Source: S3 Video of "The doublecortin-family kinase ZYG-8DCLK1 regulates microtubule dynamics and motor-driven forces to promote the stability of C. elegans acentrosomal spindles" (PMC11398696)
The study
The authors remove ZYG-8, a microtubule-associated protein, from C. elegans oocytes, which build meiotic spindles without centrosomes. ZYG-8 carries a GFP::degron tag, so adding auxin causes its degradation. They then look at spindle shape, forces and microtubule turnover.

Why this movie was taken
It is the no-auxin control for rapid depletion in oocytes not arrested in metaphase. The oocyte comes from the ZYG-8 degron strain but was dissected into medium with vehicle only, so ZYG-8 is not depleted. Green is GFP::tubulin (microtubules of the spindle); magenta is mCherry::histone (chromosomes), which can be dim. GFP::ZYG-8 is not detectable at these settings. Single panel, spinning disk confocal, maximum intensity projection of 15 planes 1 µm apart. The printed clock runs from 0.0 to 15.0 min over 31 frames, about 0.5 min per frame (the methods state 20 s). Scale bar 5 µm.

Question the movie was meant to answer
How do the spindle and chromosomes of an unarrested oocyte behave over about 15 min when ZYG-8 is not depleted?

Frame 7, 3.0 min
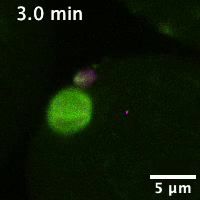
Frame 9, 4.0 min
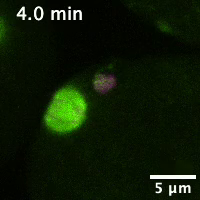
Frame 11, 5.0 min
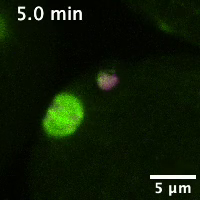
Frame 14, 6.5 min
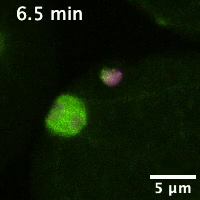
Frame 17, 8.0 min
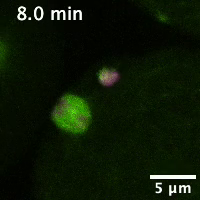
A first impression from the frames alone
Separation stalls for about five minutes while the spindle loses tubulin. Seen: the two areas stay about 2.5 µm apart from 3.0 to 8.0 min. During this time tubulin first rises and then falls sharply; widening begins only as the body becomes a barrel. Established: spindle shortening and later midzone-driven elongation are distinct phases in C. elegans oocytes. Inference: pushing may start only after outer microtubules are cleared, so that lateral and pole bundles act as a brake on the central array. A long gap between phases was unexpected in a control and could instead mean that the GFP::degron tag makes ZYG-8 partly defective.

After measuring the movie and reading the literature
Chromosomes pause mid-separation in a ZYG-8 degron control
In one untreated control worm egg, two chromosome sets show no net separation for about three to four minutes while the spindle turns and loses about half its microtubule signal; such a pause is already known when ZYG-8 is reduced, but whether the tag causes it here is untested.

Two tests the claim needs cannot be run: 3D distance (the movie is a projection) and an untagged vehicle control. Everything below rests on 1 of 1 untreated bipolar anaphase.

The oocyte already has a polar body, so this is probably meiosis II. At 0-1.5 min histone looks like one plate across a spindle along the cortex. The spindle rounds up and turns. From about 3.5 min two sets can be followed; at 3.0 min they cannot.

Seen: the projected distance shows no net rise until 6.9-7.65 min, then grows at 0.35-0.42 µm/min. Clustering gives plateau means of 2.35-2.70 µm. A second method, two-peak fits, gives a stable 2.64-2.69 µm only at 6.0-7.5 min; earlier fits are larger and unstable. Noise alone gives similar distances, one proxy is close to noise before 5 min, and measured early contrast is below that simulated. So 'no separation' is secure, 'constant 2.5 µm from 3 to 8 min' is not. At the stated 20 s interval the stretch is about 2.5 min rather than 3.5-4.

Tubulin rises slightly to 4.0 min, then falls to about half by 7.5-8.0 min. Polar body and cytoplasm do not dim. In a box of fixed length, flanks lose 53% and core 28% before widening, which favours the first reader's order. A box moving with the sets shows unchanged flank and pole shares until 7.5 min, so earlier pole clearing is not shown. No test here shows that flanks hold the sets back.

Most of this is in print. PMC5684144 places the A-to-B transition at 2.54 µm and calls poles brakes. PMC10775986 reports a pause of around 100 s after ZYG-8 depletion and suspects partial loss of function in untreated tagged strains. Its controls take about 125 s from rotation to anaphase B; here 270-330 s by clock or 180-225 s at 20 s (inference). That is compatible with a weakened tagged protein, but dissection, light and meiotic division differ too, so I rate the ordinary slow transition (40%) slightly above the tag (35%). Tilt (20%) stays open because rotation lasts to about 6.5 min.

S2 Fig finds no length or angle change from the tag, 70 versus 74 spindles. S3E Fig prints this oocyte without marking a pause. None of five other movies can test repetition.

Verdict: a real stall in projection, shorter than stated, a new case of a known kind, cause untested.

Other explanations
1. Ordinary A-to-B transition, slowed ex utero or by light, about 40%. For: PMC5684144 places it at 2.54 µm between set centroids; the authors say oocytes begin to arrest after extended light exposure. Against: shorter published interval; movement resumes. Untested here.
2. Tilt or rotation flattens a steady 3D rise, about 20%. For: in-plane rotation continues to about 6.5 min; no z data. Against: separation is still 2.64-2.69 µm at 6.5-7.5 min after the angle settles, axial tubulin extent falls 4.4 to 3.8 µm.
3. Flank microtubules act as a brake (first reader), about 25%; can coexist with others. For: in a box of fixed axial length, flank tubulin falls 53% from 4.5 to 7.5 min (50.2k to 23.6k) while core falls 28% (30.8k to 22.1k); flank/core ratio 1.63 to 1.07 before widening, then 0.20 at 10 min. So flanks do thin first. Against: core dims too; a box that moves with the sets shows a constant flank share (0.21-0.26) and outer share (0.10-0.13) until 7.5 min, so pole clearing first is not shown. Flank loss is gradual, with no step at onset. Order in one cell is not cause; ablation or many-oocyte timing is untested.
4. Noise or segmentation artefact: under 5% for 6.0-7.5 min, about 15% for the constant value at 3.5-5.5 min.

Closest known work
PMC10775986 (opened), nearest: a separation pause ('anaphase P', around 100 s) after ZYG-8 depletion in meiosis I and II; suspects tag hypomorphy without auxin. Left as new: a pause-like stretch in one no-auxin degron-tagged oocyte; passages read report the pause for depleted oocytes, not tagged no-auxin ones (its figures and data tables were not seen).
PMC5684144 (opened): A-to-B transition at 2.54 µm; poles act as brakes by ablation and depletion. Differs: meiosis I, untagged ZYG-8, no long plateau in passages read.
PMC8225387 (opened): density first rises then falls by mid anaphase; no pause in passages read.
PMC4481507 (opened): rotation, shrinkage, elongation, lateral bundles; no pause in passages read.
PMC11364988 (opened): anaphase B speeds only.
PMC7577052: not in the open collection.

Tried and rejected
Raw red as histone map: dominated by signal that follows tubulin. First masks lost poleward histone and caught the polar body; replaced in a check. Bleaching and saturation rejected. Dark stripes at 2-3 min as two separated sets: rejected, they run along the spindle axis. My own earlier reading that tubulin loss in the plateau is simply global: withdrawn after the fixed-length box showed preferential flank loss. Two-peak fits at 3.5-5.5 min kept as unstable, not used for a value. Polar-body area in a check unstable; only mean intensity used.

